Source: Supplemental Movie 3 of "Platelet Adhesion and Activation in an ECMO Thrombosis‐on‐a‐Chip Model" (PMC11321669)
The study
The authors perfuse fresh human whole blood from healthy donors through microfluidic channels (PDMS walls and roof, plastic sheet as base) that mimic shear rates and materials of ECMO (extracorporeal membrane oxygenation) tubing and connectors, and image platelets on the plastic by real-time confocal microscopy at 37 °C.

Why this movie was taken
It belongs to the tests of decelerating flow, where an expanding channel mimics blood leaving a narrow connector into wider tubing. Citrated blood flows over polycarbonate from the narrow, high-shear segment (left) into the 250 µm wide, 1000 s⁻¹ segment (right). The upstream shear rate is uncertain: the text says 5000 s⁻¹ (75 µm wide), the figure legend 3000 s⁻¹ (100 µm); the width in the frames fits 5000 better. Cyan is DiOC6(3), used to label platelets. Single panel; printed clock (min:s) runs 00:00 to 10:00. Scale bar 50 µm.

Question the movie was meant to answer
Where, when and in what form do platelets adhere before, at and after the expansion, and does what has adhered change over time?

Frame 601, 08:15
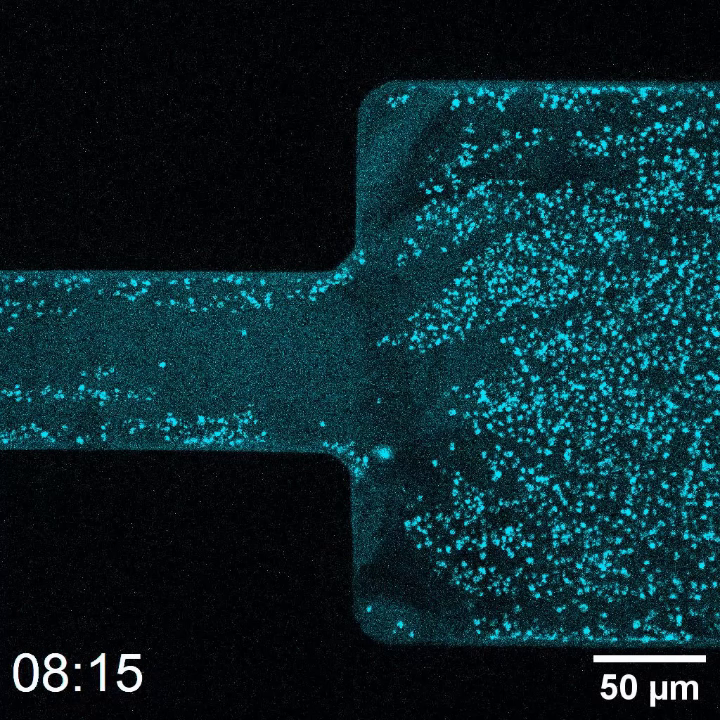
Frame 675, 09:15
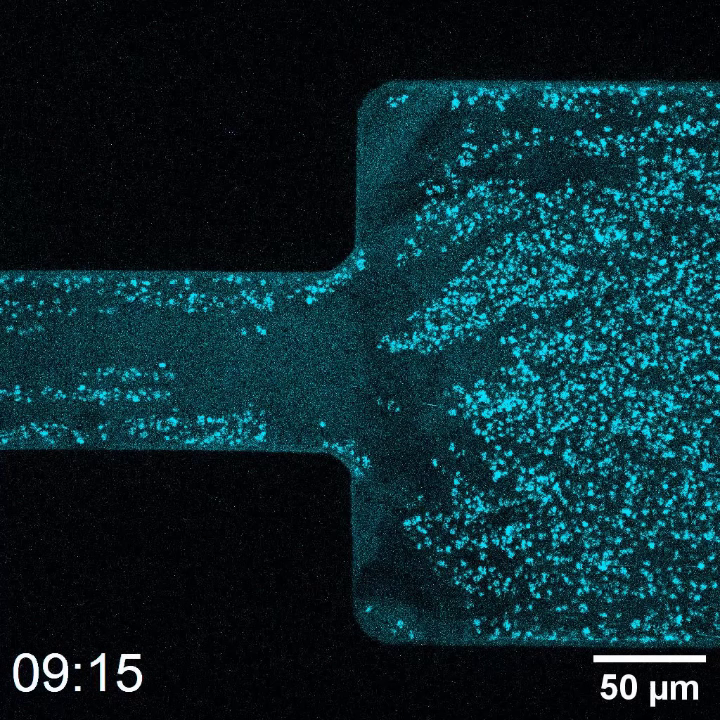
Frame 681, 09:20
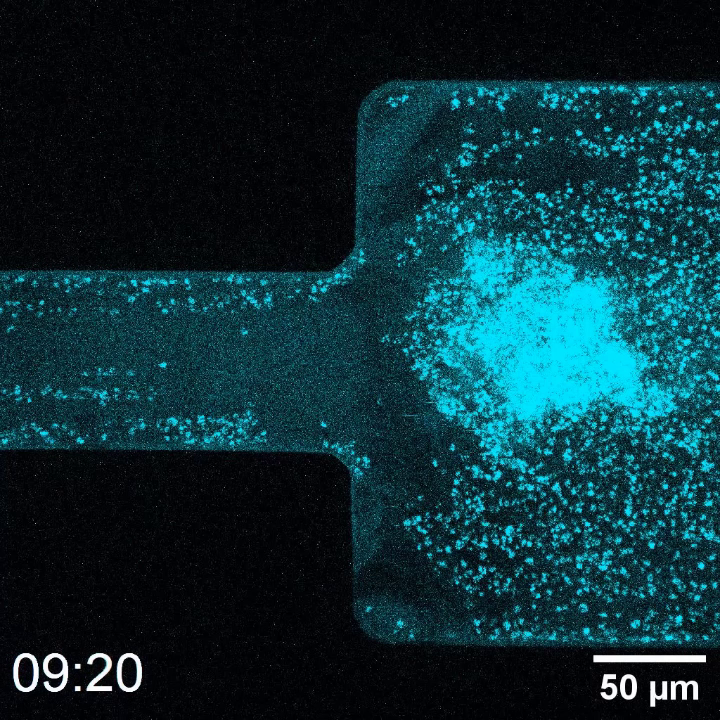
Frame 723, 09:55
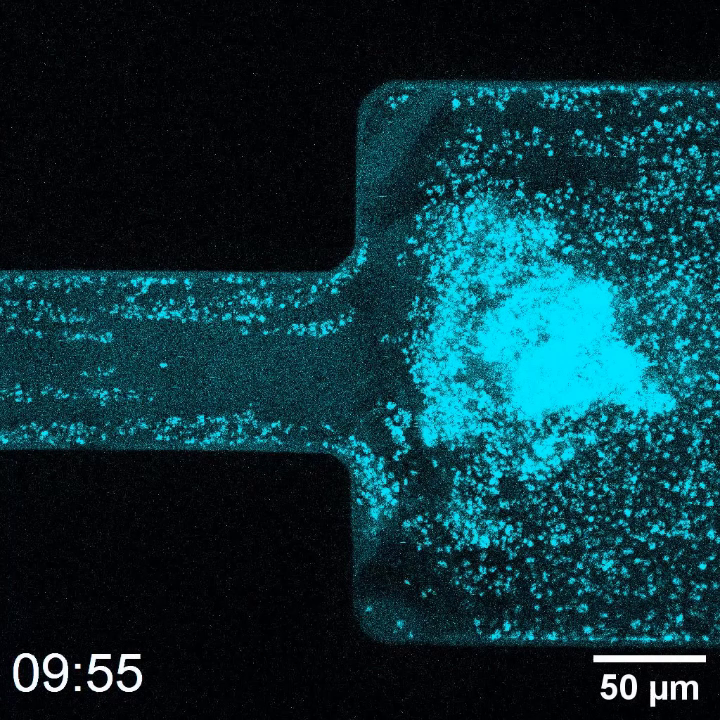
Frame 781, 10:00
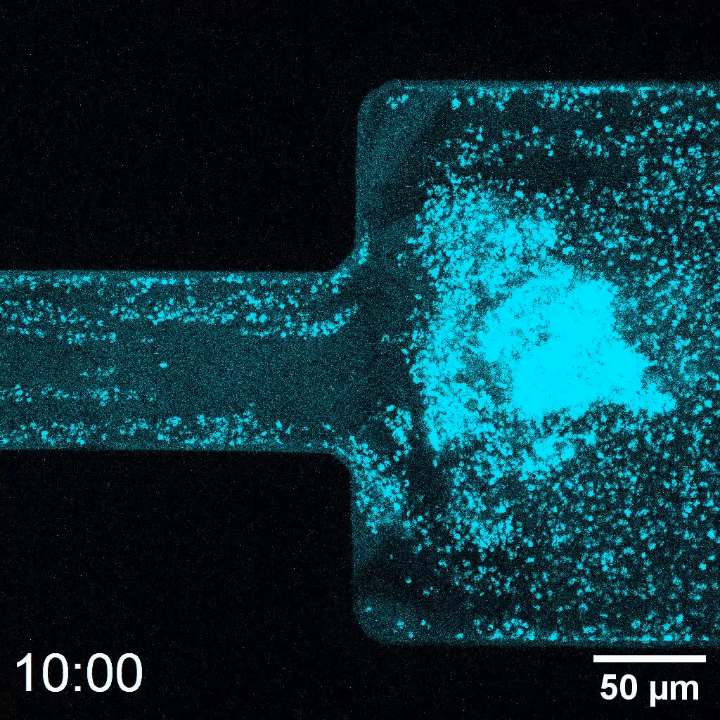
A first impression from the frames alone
The mass recruits platelets on its upstream face, reversing the downstream-wake growth seen before, and fills plastic that had stayed bare for nine minutes. Seen: small groups had lengthened downstream, and the jet axis near the front stayed nearly bare until 09:15. After 09:20 a dense crescent packs the upstream side by 09:45, while the core's downstream edge barely extends. Inference: that plastic was probably limited by flow rather than by its chemistry. A large obstacle may create a slowed upstream zone, or released agonist and exposed adhesive protein may change capture. A size-dependent switch from wake growth to upstream growth would be worth defining.

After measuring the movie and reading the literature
Captured clot gathers platelets upstream and sideways
In one of one such event filmed at a channel widening, a large platelet clump stuck within five seconds and platelet cover then rose on its upstream and side margins but not downstream; over half of the final cover in the central upstream strip came with the clump itself, and why the rest gathered there was not tested.

Blood leaving a narrow channel deposits few platelets on the plastic straight in front of the opening. The first reader saw that area fill after a large mass appeared, and read it as growth against the flow, a reversal of earlier downstream lengthening.

The tests that would settle the cause are missing: flow was not measured, there is no inert obstacle or inhibitor, and this is one event. The one comparable mass, in the constriction movie, filled mainly downstream (0 of 1 repeats), though its geometry differs.

What is seen is an asymmetry. The movie holds one new image per five seconds and is frozen after frame 729. The mass arrives within one interval, already fringed on its upstream side. In the axial strip before it, cover goes from 14% to 55% in that step and then to 84% over about 50 s, so more than half of the filling is the arrival. Afterwards the axial front stays within a few pixels: the fringe fills in rather than creeping upstream. At 10-20 µm from the core, cover rises from 54 to 73% upstream and more on both flanks (35 to 71%, 43 to 68%), while downstream it falls from 61 to 51%. Blocks of fringe texture that could be matched move little, so later gain looks like added material; early sliding is not excluded.

Platelets also accumulate in the feeding channel, 10 to 21% overall, and at its lower corner. Part of that rise began before the mass and part is recovery from a drop at landing. Agonist from the mass could reach there only against the flow. Slower flow or more sticky material from upstream fits better, but neither was measured and my streak count could not decide.

The claimed reversal is weak. Small groups lengthened downstream in four of five intervals, but the bias had gone in the last interval before landing, and narrow-channel groups favoured downstream after it. A size-dependent switch has no support.

The paper reports the event as an aggregate that rapidly bound more platelets into an occlusive clot, and Figure 4D shows it. The passages read give no direction, and the authors could not say whether aggregates formed during blood collection. Upstream preference beyond a reactive patch is already described (PMC8827456); slowed zones on both sides of a thrombus are too (PMC3788741).

I conclude that, in this event, a captured aggregate brought its own fringe and cover then rose on its upstream and lateral margins, alongside a wider change in the channel. It is a new setting for known behaviour; the cause is inferred.

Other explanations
Probabilities overlap; the accounts can act together.
1) Fringe of the same embolus landing, spreading and settling: SEEN for the first 5-10 s (strip 14 to 54% with the mass; crescent gain v loss 10.9 v 3.7%, then 5.4 v 6.5%). Against as sole cause: cover keeps rising later with little block displacement. About 25% as sole cause.
2) Whole-channel change (less flow through partial blockage, or more sticky material coming from upstream): for, narrow-channel adhesion rises over 100 um upstream, beginning before the mass, and the lower corner fills; a clump appears at (390,400) by 711. Against, top-right and low-right regions do not gain. About 45% as an important contributor. Untested.
3) Released agonist: a carried plume should favour downstream, where cover falls, and it cannot explain the narrow channel. Adhesive protein on the mass remains possible; no marker was imaged. About 15%.
4) Size-dependent switch from wake to upstream growth: against, one event and one size, Movie 2 mass grew mainly downstream, the wake bias was gone before landing. About 5%.
5) Artefact: field shift 0 px at landing and after; repeats removed. Slight dimming may add to the downstream fall (far top 27.3 to 23.5%) but cannot produce the upstream gain. Under 3%.

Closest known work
NEAREST, opened: PMC8827456. Simulation, said to be consistent with experiments: growth favours the upstream end and extends beyond the reactive patch because activated platelets at the leading edge recruit others without collagen. Same: upstream preference onto non-reactive surface. Left as new: the seed is a captured aggregate on uncoated polycarbonate at an expansion, gain on flanks exceeds upstream gain, and the feeding channel gains as well; n=1.
Opened: PMC3788741, simulation with in vivo comparison: near-wall velocity drops before and behind a thrombus and red cells enhance deposition. It predicts slow zones on both sides, so does not explain the asymmetry.
Opened: PMC6627598, thrombus location in stenotic channels; no captured-embolus margin growth in the passages read.
Not opened, topic only: PMC4682839, PMC12581891, PMC3806794.
Seven searches returned no paper that follows margin growth on a captured embolus at an expansion; paywalled work was not searched.

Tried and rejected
Streak counting for slowed flow: 0-5 streaks per frame in either region, including before landing; uninformative. Unregistered growth direction gave an apparent reversal before the mass (0.036 down v 0.088 up, frames 487-639); removing a 1-px shift left no clear bias (0.039 v 0.051), so no reversal is claimed. 'Core area' growth 4438 to 6048 um2 merges dense crescent with mass and is not used as core growth. Movie 2 sector fills use a mask that merges two masses and moving fragments, so only the direction is used.

